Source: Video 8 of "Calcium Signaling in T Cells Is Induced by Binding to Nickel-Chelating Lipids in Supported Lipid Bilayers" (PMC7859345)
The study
The authors drop human Jurkat T cells onto glass-supported lipid bilayers of varied composition and follow calcium in the cells, to learn how nickel-chelating lipids, which anchor His-tagged proteins, and the anchored proteins influence the cells.

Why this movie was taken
It tests a second protein ligand in place of rat CD2. The bilayer contains 10 wt% of the nickel-chelating lipid DGS-NTA(Ni) and carries 629 molecules per µm² of L3-12 T-cell receptor protein, without BSA blocking. This protein binds HLA-DQ8-glia-α1, a non-signalling molecule expressed on the Jurkat cells, which also express rat CD48. Cells are loaded with Fluo4-AM (greyscale; brighter when calcium rises). Single panel, epi-fluorescence, 10x air objective. Recording starts when cells are added; 150 frames, about 5 s apart, 750 s in total. Scale bar 50 µm.

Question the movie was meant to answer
Does calcium change in cells arriving on this surface, in how many of them, and how long after landing?

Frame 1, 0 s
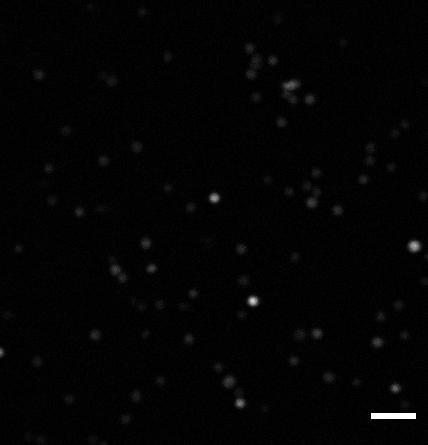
Jurkat T cells are settling onto a fluid lipid bilayer that reverses the usual recognition geometry: the T-cell receptor protein L3-12 sits on the surface, anchored through its His-tag to nickel-chelating lipids, and its ligand HLA-DQ8-glia-α1 is on the cells. That ligand does not signal, so binding should hold a cell close to the bilayer without itself triggering it. In T cells generally, triggering of the cell's own receptor activates phospholipase Cγ1; the IP3 it makes releases calcium from the endoplasmic reticulum, and store depletion then opens Orai channels in the plasma membrane. Fluo-4 brightens as this cytosolic calcium rises. The experiment therefore asks whether close contact with this unblocked, nickel-bearing surface is enough to start that pathway.

Most of the roughly 80 cells now look near resting calcium, since their Fluo-4 signal is dim. Nearly all form compact, sharp spots, so these first cells have probably already reached the surface, and their exact landing times are unknown. Three scattered cells are far brighter. They may have landed and responded already, but spontaneous calcium activity, damage or heavier dye loading would look the same in one frame. The small clusters are no brighter as a group, so cell–cell contact alone does not obviously raise calcium here.

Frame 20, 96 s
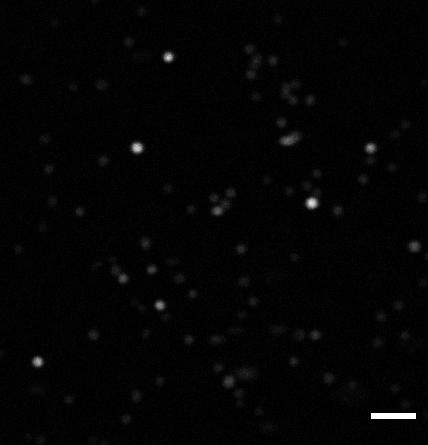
Single Jurkat cells are raising their calcium one after another, out of step with each other. About seven cells that lay dim and already in place at the start brighten during this interval, most of them reaching near-maximal signal within 5–15 s. One gives a whole transient: it climbs from about 30 s, peaks near 40 s and is back at rest by about 90 s. The other clear responders, which fire between about 50 and 96 s, are all still well above rest at 96 s. Two of the three cells that were bright at first have also returned to rest and the third is fading, so damage or heavy dye loading no longer explains them well.

Such steep rises suggest release from the endoplasmic reticulum. The complete transient shows that calcium can be cleared within a minute, while the cells that stay raised may have Orai entry as well, though they have not been followed long enough to tell. Touching neighbours stay dim, so each cell seems to respond on its own. Most cells remain at rest, and a newly arrived group near the middle is not strongly bright, so contact does not trigger at once. Surface contact or spontaneous activity could each cause these rises.

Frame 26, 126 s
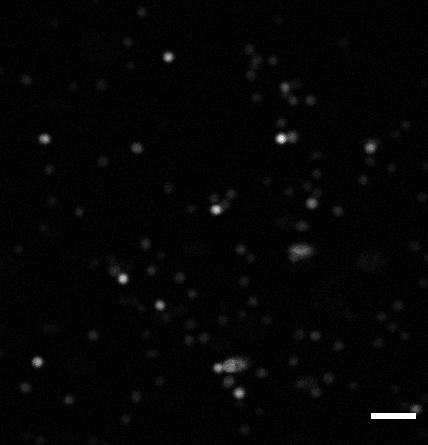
Jurkat cells keep responding one by one, and landing can now be linked to a calcium rise. A blurred pair settling at 96 s comes into focus by 101 s; one partner brightens sharply and stays high, while the other remains dim. Part of that jump is focus, but the difference between partners points to a real rise within seconds of landing. One cell of the newly arrived central group also climbs by about 106–111 s and stays high, so its response followed arrival after a delay of some 20–30 s. About four other settled cells brighten at different moments.

Some earlier responders fade, but at least three stay bright for the full 30 s; these cells may be refilling stores through Orai channels, or clearing calcium slowly. Most cells remain at rest, so contact alone is evidently not enough this early. The broad patches that sharpen late are probably sinking clumps, whose calcium cannot be judged yet.

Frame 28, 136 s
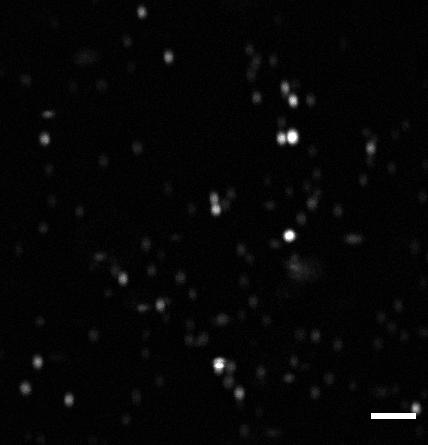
Landed Jurkat cells are now firing in quick succession, and one gives a clear delay. The pair that settled by about 101 s had one responding partner; the other stays dim until 126 s, rises slightly at 131 s, then jumps to among the brightest cells by 136 s, some 30–35 s after landing. Such a lag would suit a trigger that builds up during contact, though a signal from its active partner is also possible. In the central group a second cell rises beside one still high. It is one of the three that were bright at 0 s and had rested since about 45 s, so a Jurkat cell here can fire twice. At least four other settled cells climb over 5–10 s while a few earlier responders fade, so the responding population is widening.

The broad patch that was still sinking at 126 s sharpens into one very bright cell. Its total light was already high while blurred, so its calcium was probably raised before it settled. Not every bright cell, then, can be credited to the bilayer. Most landed cells remain near rest, and others are still arriving.

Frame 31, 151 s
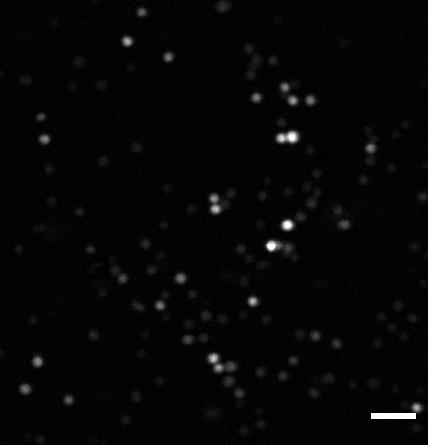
Jurkat cells keep switching on one at a time, and a newly landing group adds another response close to contact. The diffuse clump sinks and separates into several cells. At 146 s its two main members look similarly dim, yet by 151 s one is among the brightest cells while its neighbour stays low. The clump's summed light also grows by about half, which focus alone would not do, so that cell's calcium probably rose within about 5 s.

At least four settled cells also climb: some brighten abruptly within one or two frames, others over about 10 s. One of them is the cell that was brightest at 0 s; at rest since about 65 s, it jumps again between 136 and 146 s. Such steep, unsynchronised rises suit a threshold, probably IP3-driven release that reinforces itself once begun. The late responder of the earlier pair and both central cells stay high, consistent with continued Orai entry, while several others fade.

The very bright cell that settled earlier still drifts, but more slowly, so its calcium was high before it was firmly held. Most landed cells remain near rest.

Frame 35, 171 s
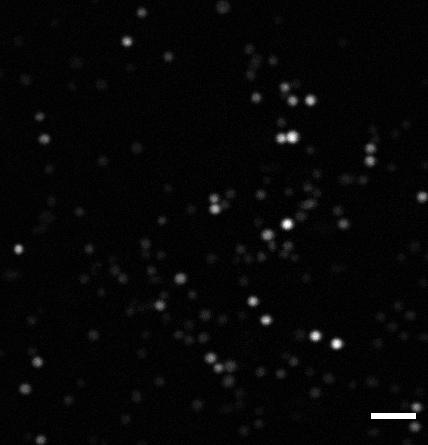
Settled Jurkat cells are joining the response faster than responders drop out. Around eight that were dim or only modestly raised at 151 s climb at different moments. One jumps within 5 s to among the brightest cells, its neighbour rises over about 10 s, and others ignite near 161 and 166 s. Most were already in focus, so landing optics cannot explain these rises; they fit a trigger that builds during contact, with each cell's threshold or contact time setting its delay. Several stay high for 10–15 s, too briefly to distinguish prolonged Orai entry from slow clearance.

The bright member of the newly landed group behaves differently: it shifts about 12 µm, uncovering a dim cell, and loses signal steadily from about 156 s. The group's total light falls by more than half by 171 s, so this is a real fall in calcium and not only a change of overlap or focus; its grip on the bilayer is probably still weak. Several other earlier responders fade, while both central cells remain raised. Most cells still rest.

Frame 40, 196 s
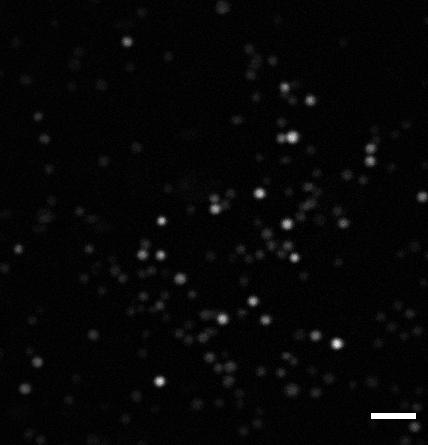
Calcium responses are now starting and ending at similar rates, so the active population is turning over. Seven Jurkat cells light up: three within 5 s of 171 s, then four between about 186 and 196 s. Most were already settled and dim for at least 15 s, so the trigger again lags arrival; two climb over about 10 s rather than in one jump. The early three remain bright for 20 s or more. A roughly similar number fade toward rest, over several frames rather than abruptly, as expected if pumps are clearing calcium from the cytosol.

Duration differs even between touching cells: in two pairs one partner fades while the other stays raised, so store refilling and Orai entry probably vary cell by cell. Several responders stay high throughout, favouring sustained entry, though slow clearance remains possible. A newly sunk cell sharpens into focus by about 191 s yet stays dim, showing once more that arrival alone does not trigger at once.

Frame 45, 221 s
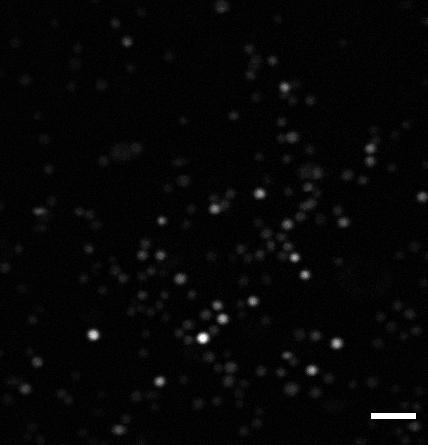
Calcium responses are still ending about as fast as they start, with some 30 cells raised throughout, and the new ones are among the strongest so far. Four clear responders switch on at different times: one by 206 s, then three between 206 and 216 s (motion smears the 211 s frame, limiting precision). All were settled and dim or only modestly raised beforehand, again pointing to a trigger that lags contact. One, in a loose group, jumps by 216 s and is the brightest cell by 221 s, while its nearest neighbours show no matching jump, so its calcium rise has not visibly spread to them.

At least six earlier responders decline, two falling to near rest within about 15 s, probably as release ends and pumps clear calcium. Several others barely fade, so bleaching alone cannot explain these losses; the holders probably retain more Orai entry. New cells and clumps keep settling, most staying dim or modest, so the field mixes cells with different contact times.

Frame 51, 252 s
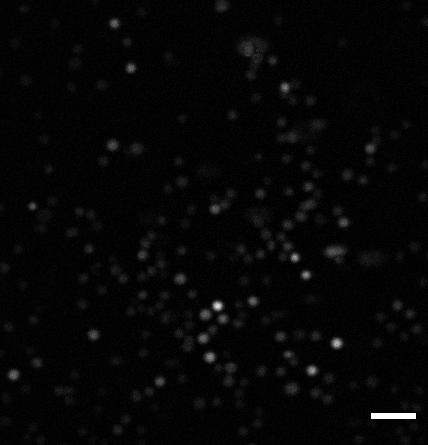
Jurkat calcium responses still start about as fast as they end, and one settled cell rebounds before its first response is over: it dims to under half of its peak by about 237 s, then recovers over 10–15 s. Its store was therefore probably not exhausted, and renewed IP3-driven release or fluctuating Orai entry could explain the rebound.

In the loose group, the cell that peaked at 221 s fades over 30 s, while a modestly raised recent arrival climbs by 242 s to become the brightest. Another rises mildly and a fourth, nearby, brightens by 252 s. Calcium rises are thus clustering here; however, these cells are about 15–60 µm apart, so similar contact age is as plausible as a signal between them.

Elsewhere, a cell that arrived at about 200–206 s jumps between 232 and 237 s, a delay of roughly 30 s, and a dim cell in place for over two minutes brightens at 247–252 s. At least six responders fall toward rest, probably as pumps outpace entry. A diffuse patch resolves into a moderately bright cell, while other clumps are still sinking.

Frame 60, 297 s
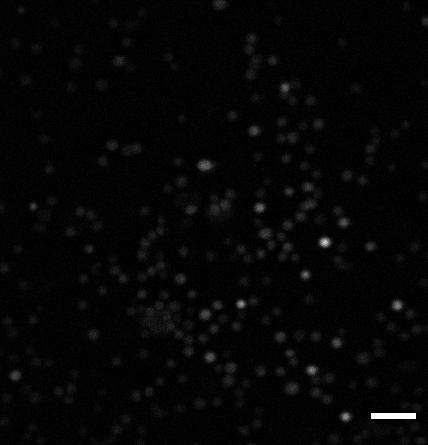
Calcium activity is fading among many settled Jurkat cells, with raised cells falling from about 30 to 20, while newly landed cells supply more of the bright ones. In the loose group, a raised cell jumps by 257 s to become the field's brightest, then declines to a modest level by 292–297 s. A dim cell beyond it rises by 272–282 s and stays high. This run of nearby responses keeps a local signal possible, but shared contact age still explains it. Another settled cell fires by 262 s and is nearly back to rest by 297 s, suggesting release without lasting Orai entry.

Among arrivals, one clump yields a very bright cell from about 262 s that holds for over 30 s, but its light was already high while blurred. The patch beside it resolves by 267 s into a moderately bright cell that then fades slowly. Close by, a cell in place since the start jumps between 257 and 267 s and holds, so focus plays no part in its rise. The upper clump also sinks already bright, then separates into dim cells; its total light falls to about a third by 297 s, so calcium raised before landing was probably lost soon after.

At least six earlier responders fade, probably as pumps outpace entry. Most landed cells remain near rest.

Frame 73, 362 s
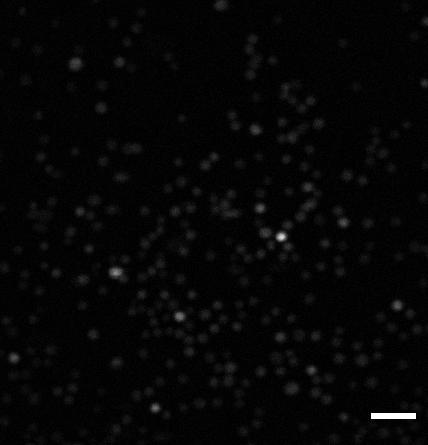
Settled Jurkat cells are still firing occasionally, but responses are ending faster than they begin, and many of the strong signals now come from recent arrivals. One settled, dim cell gives almost a whole transient: it is the brightest in the field by 307 s, holds to 317 s, falls by 342 s and is near rest by 352 s. That 40–50 s course suggests store release with little lasting Orai entry. Another cell in a tight group climbs modestly by 352 s, then strongly by 362 s, while its close neighbours stay dim.

Sinking clumps give mixed outcomes. One leaves a bright cell from about 317 s that declines only slowly; a second yields one by 352 s; a third resolves into dim cells. Overlap and focus complicate their onset, but the persistent signals suggest genuinely raised calcium. Another arrival is bright at 332 s and modest by 352 s.

The brightest loose-group responder fades gradually, as do at least five others, while a few hold, so declines remain cell-specific. Most landed cells rest.

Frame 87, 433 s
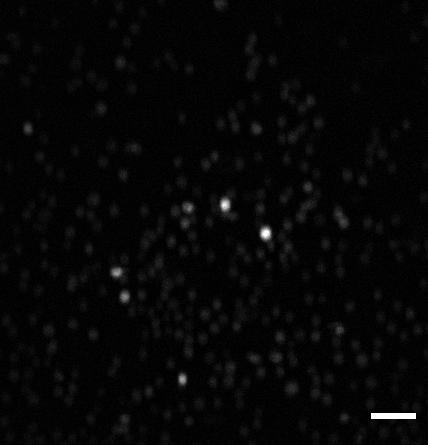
Jurkat cells are still firing in scattered bursts, with strong signals now confined to a few cells at a time. Two settled cells give short transients: one peaks near 372–378 s, the other near 383 s, and both approach rest within about 25 s, suggesting store release with little lasting Orai entry. The cell brightest at 362 s also falls to near rest by 388 s.

Its neighbour, about 18 µm away, stays only modestly raised for some 70 s, then jumps between 423 and 433 s to become the brightest. Such a long gap argues against a rapidly spreading signal. A central-group cell and an isolated dim one also fire between 408 and 428 s, so long contact does not preclude a strong response.

An already raised recent arrival surges to a peak at 378–388 s, then declines slowly, probably renewed release followed by some entry. Below it, another cell sinks as a faint patch at 383 s and is bright by 388 s; its total light more than triples in that step, so its calcium probably rose within seconds of landing. Most landed cells remain near rest; vertical smearing late on is motion, not cell elongation.

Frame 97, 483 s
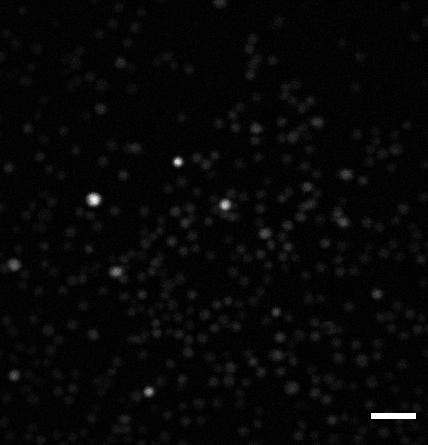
Jurkat cells are still replacing one another in the active state, with only a handful strongly raised at once among more than 350 visible cells. Two settled, dim cells fire nearly together but far apart, peaking near 453–458 s. One is almost back to rest by 483 s, a transient of roughly 25–30 s that suggests store release with little lasting Orai entry; the other fades more slowly. Two more then ignite: one climbs from 473 to 483 s, while a long-visible dim cell jumps within that same 10 s to become the brightest. Delayed triggering therefore continues eight minutes in, although spontaneous firing remains possible.

The cell brightest at 433 s loses about half of its signal by 463 s and three quarters by 483 s, yet a nearby responder stays high and declines only gently over 50 s, favouring continued entry or slow clearance. At least four others fade. A sinking patch yields one moderately bright cell, whose onset blur obscures. Most landed cells remain near rest.

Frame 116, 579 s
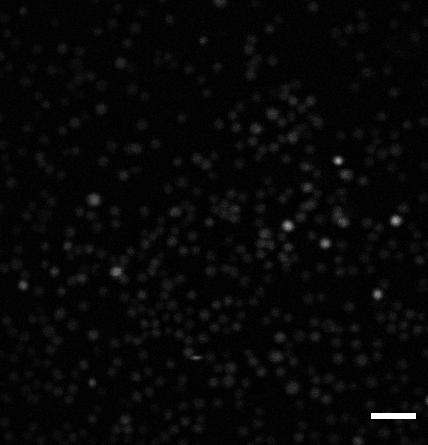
Jurkat cells are still starting new calcium responses almost ten minutes in, but the field first goes quieter as earlier responses end. By about 513 s, three of the bright cells are near rest, as expected if pumps clear calcium after release. The brightest instead stays high to about 534 s and only then declines slowly, so it probably kept more Orai entry open.

Fresh responses then come mainly from cells that have sat still for minutes. One rises over roughly 513–549 s. Another, dim and in place since about 320 s, jumps between 534 and 544 s and holds for over 30 s, a delay of more than three minutes. A faint cell gives a 25–30 s transient from about 539 s. Between 564 and 579 s the cell that had settled already bright near 136 s fires again after more than five minutes at rest. A small body, narrower than its neighbours, sinks in already bright at 564 s and is stationary by 579 s; it may be a damaged cell rather than a responder.

A modestly raised cell dims to rest by about 540 s, then brightens again by 579 s, a further repeat. Most cells, including a dim clump beneath a faded responder, remain near rest.

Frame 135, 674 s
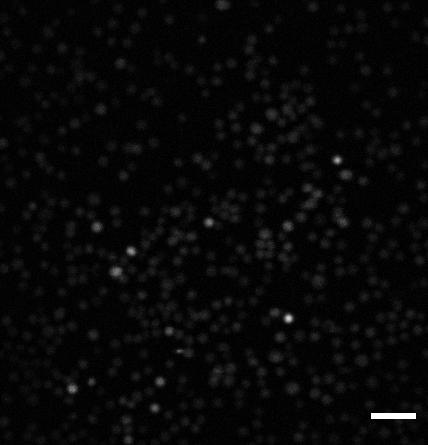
Jurkat cells are again starting new calcium responses, enough to replace those that end, with no general rise across the field. In the tight upper group one settled cell fires near 589 s and another, about 20 µm away, peaks near 624 s and is at rest by 659 s. Both had already responded once, around 136–200 s, so each waited seven minutes or more between responses. Below them another cell jumps by 644 s and is nearly back within 30 s, as does a separate dim cell further off. Such brief courses suggest store release with little lasting Orai entry, and most of their neighbours stay dim.

Longer signals run alongside. A cell already raised becomes the brightest by 594 s and declines over about 80 s. Two others hold almost level for the full 95 s: the small body that sank in at 564 s and a cell raised since about 350 s. So flat a signal suits damage or heavy dye at least as well as continued Orai entry. Three bright cells return toward rest by about 624 s.

Several long-visible, dim cells ignite late, one becoming the brightest between 659 and 674 s. Delayed firing thus persists past eleven minutes, whether contact-triggered or spontaneous, while most cells stay at rest.

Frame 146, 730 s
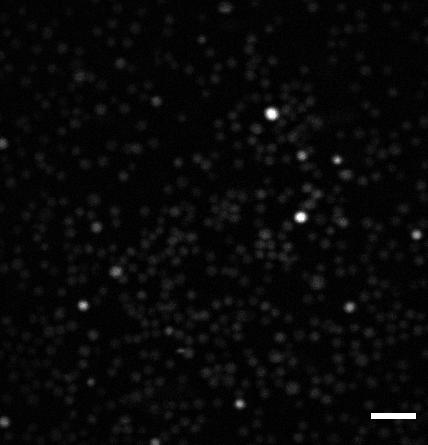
Jurkat calcium activity dips as earlier responses end, then settled cells fire a fresh burst twelve minutes into the recording. The cell brightest at 674 s is near rest by about 705 s and at least four others decline, two by 695 s, consistent with release ending and pumps clearing calcium. The two long-raised signals stay level, again fitting damage or heavy dye at least as well as Orai entry.

In the upper group, a modestly raised cell jumps between 695 and 705 s to become the field's brightest and holds for 25 s. It was already larger and brighter than its neighbours, so greater dye content may exaggerate its peak. Another dim, stationary cell ignites between 710 and 720 s, and at least five more brighten at scattered sites between about 695 and 730 s. Close neighbours of the two brightest stay dim, so no wave is spreading.

Only about ten of several hundred cells are strongly raised at once. Contact is thus compatible with late, sporadic firing. First responses among late-landing cells are now almost as rare as in the study's movie of a BSA-blocked bilayer carrying more L3-12, so spontaneous activity could account for much of this late firing.

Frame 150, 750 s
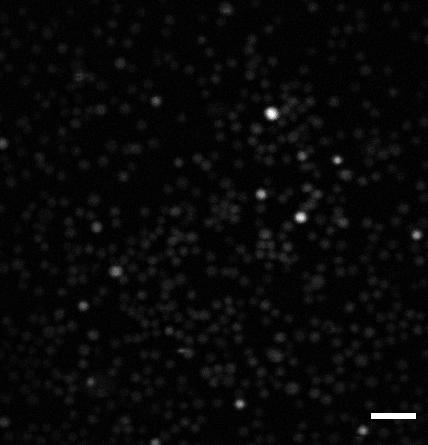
Jurkat cells end the recording with a few separate calcium responses starting while others decay. One settled cell in the upper middle climbs by 735 s, is high by 740 s and holds to 750 s, while its dim neighbour does not follow; the cell at this spot had already responded at about 176–240 s and then rested for some eight minutes. Near the lower edge, another cell brightens between 740 and 750 s. Against these, one responder falls to near rest by about 745 s and two others fade, probably as pumps clear calcium. The brightest upper cell stays high for 45 s, favouring continued Orai entry, although slow clearance or damage could also sustain it.

Across 750 s, calcium rises at least once in about half of the cells that arrived in the first 150 s but in far fewer of the later ones, so only about ten cells are strongly raised at once by the end. Delays range from seconds after landing to many minutes. That pattern suits chance triggering whose likelihood drops during the recording rather than a uniform response. The study's other movies suggest the cause: many cells also respond on a nickel-lipid bilayer without ligand, and few on a BSA-blocked one carrying more L3-12, so the unblocked nickel surface is the likelier trigger, not ligand binding or spontaneous firing alone.

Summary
Jurkat cells sink onto the nickel-bearing bilayer, where anchored L3-12 can hold them through a ligand that does not signal. In T cells generally, receptor triggering releases stored calcium and then opens Orai channels; Fluo-4 here reports only the calcium rise. At 0 s about three of roughly 80 cells, mostly already on the surface, are bright. Cells then fire separately, and the raised number climbs to about 30 of 136 visible cells at 151 s and stays near 30 until about 252 s, with starts and ends in balance. Endings then outpace onsets: about 20 cells are raised at 297 s and 11 of some 360 at 483 s. A modest late burst leaves ten or so strongly raised among nearly 500. Typical responses last 30–70 s at half height; some last minutes, probably through Orai, though slow clearance is possible. Several cells fire twice, minutes apart. Touching neighbours often stay dim, and no wave crosses the field.

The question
Yes, calcium rises on this surface. About half of the cells that arrived in the first 150 s respond at some time (72 of 137 tracked), which agrees with the signalling fraction of 0.52 in the authors' caption. Later arrivals respond less: about a fifth within 150 s of landing for those arriving at 150–300 s, under a tenth after 300 s. About a quarter of all tracked cells respond, so snapshots understate the effect. Delay varies widely. Among responders that arrived at 5–300 s the median is roughly 75 s, about a fifth are bright within 10 s, and a quarter wait over 220 s; the caption's average is 220 s, perhaps by another definition. One pair shows both extremes, with partners firing within 5 s and at 30–35 s.

The comparison movies narrow the cause. Measured the same way, 170 of 256 early arrivals respond on the ligand-free bilayer with the same nickel-lipid content, but only 9 of 62 on the BSA-blocked bilayer carrying three times more L3-12. Neither L3-12 binding nor spontaneous firing alone therefore explains most of the early responses; the unblocked nickel surface probably does. How is a guess: other work shows that trapping or slowing the receptor in close contacts with a bilayer suffices to start signalling (PMC8488633), and nickel lipids might hold cell-surface proteins that way.

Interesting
1. The chance of responding falls during the recording. First responses among cells present early drop from about 0.19 per cell per minute to 0.02, and cells that land late start at 0.05 or less. Time in contact is not the whole reason, because new arrivals are affected too. Resting signal falls only slightly, so bleaching is unlikely to hide it. A similar decline on the ligand-free and OKT3 surfaces points to ageing or selection of the cells, or crowding, besides any change in the bilayer. Adding fresh cells late would test it.

2. Some cells give short transients, others stay high, and some fire again after minutes at rest. Individual Orai entry or store refilling may set duration. In Jurkat cells stimulated through their receptor, large slow calcium oscillations depend mainly on store-operated entry (PMC10641176), so even transients of about a minute may involve Orai. I am confident of the repeats, less of the mechanism. Orai inhibition or calcium-free medium should shorten the long responses.

3. Some cells are bright before they are stationary (by 136 and 267 s). Their summed light was already high while blurred, so calcium may rise during loose contact or before contact, or the cells may be damaged. One small body that sank in bright at 564 s never varies and is probably damaged. Other arrivals clearly brighten on landing (151 and 388 s). Interference reflection imaging with a ratiometric dye and a viability stain could separate these.

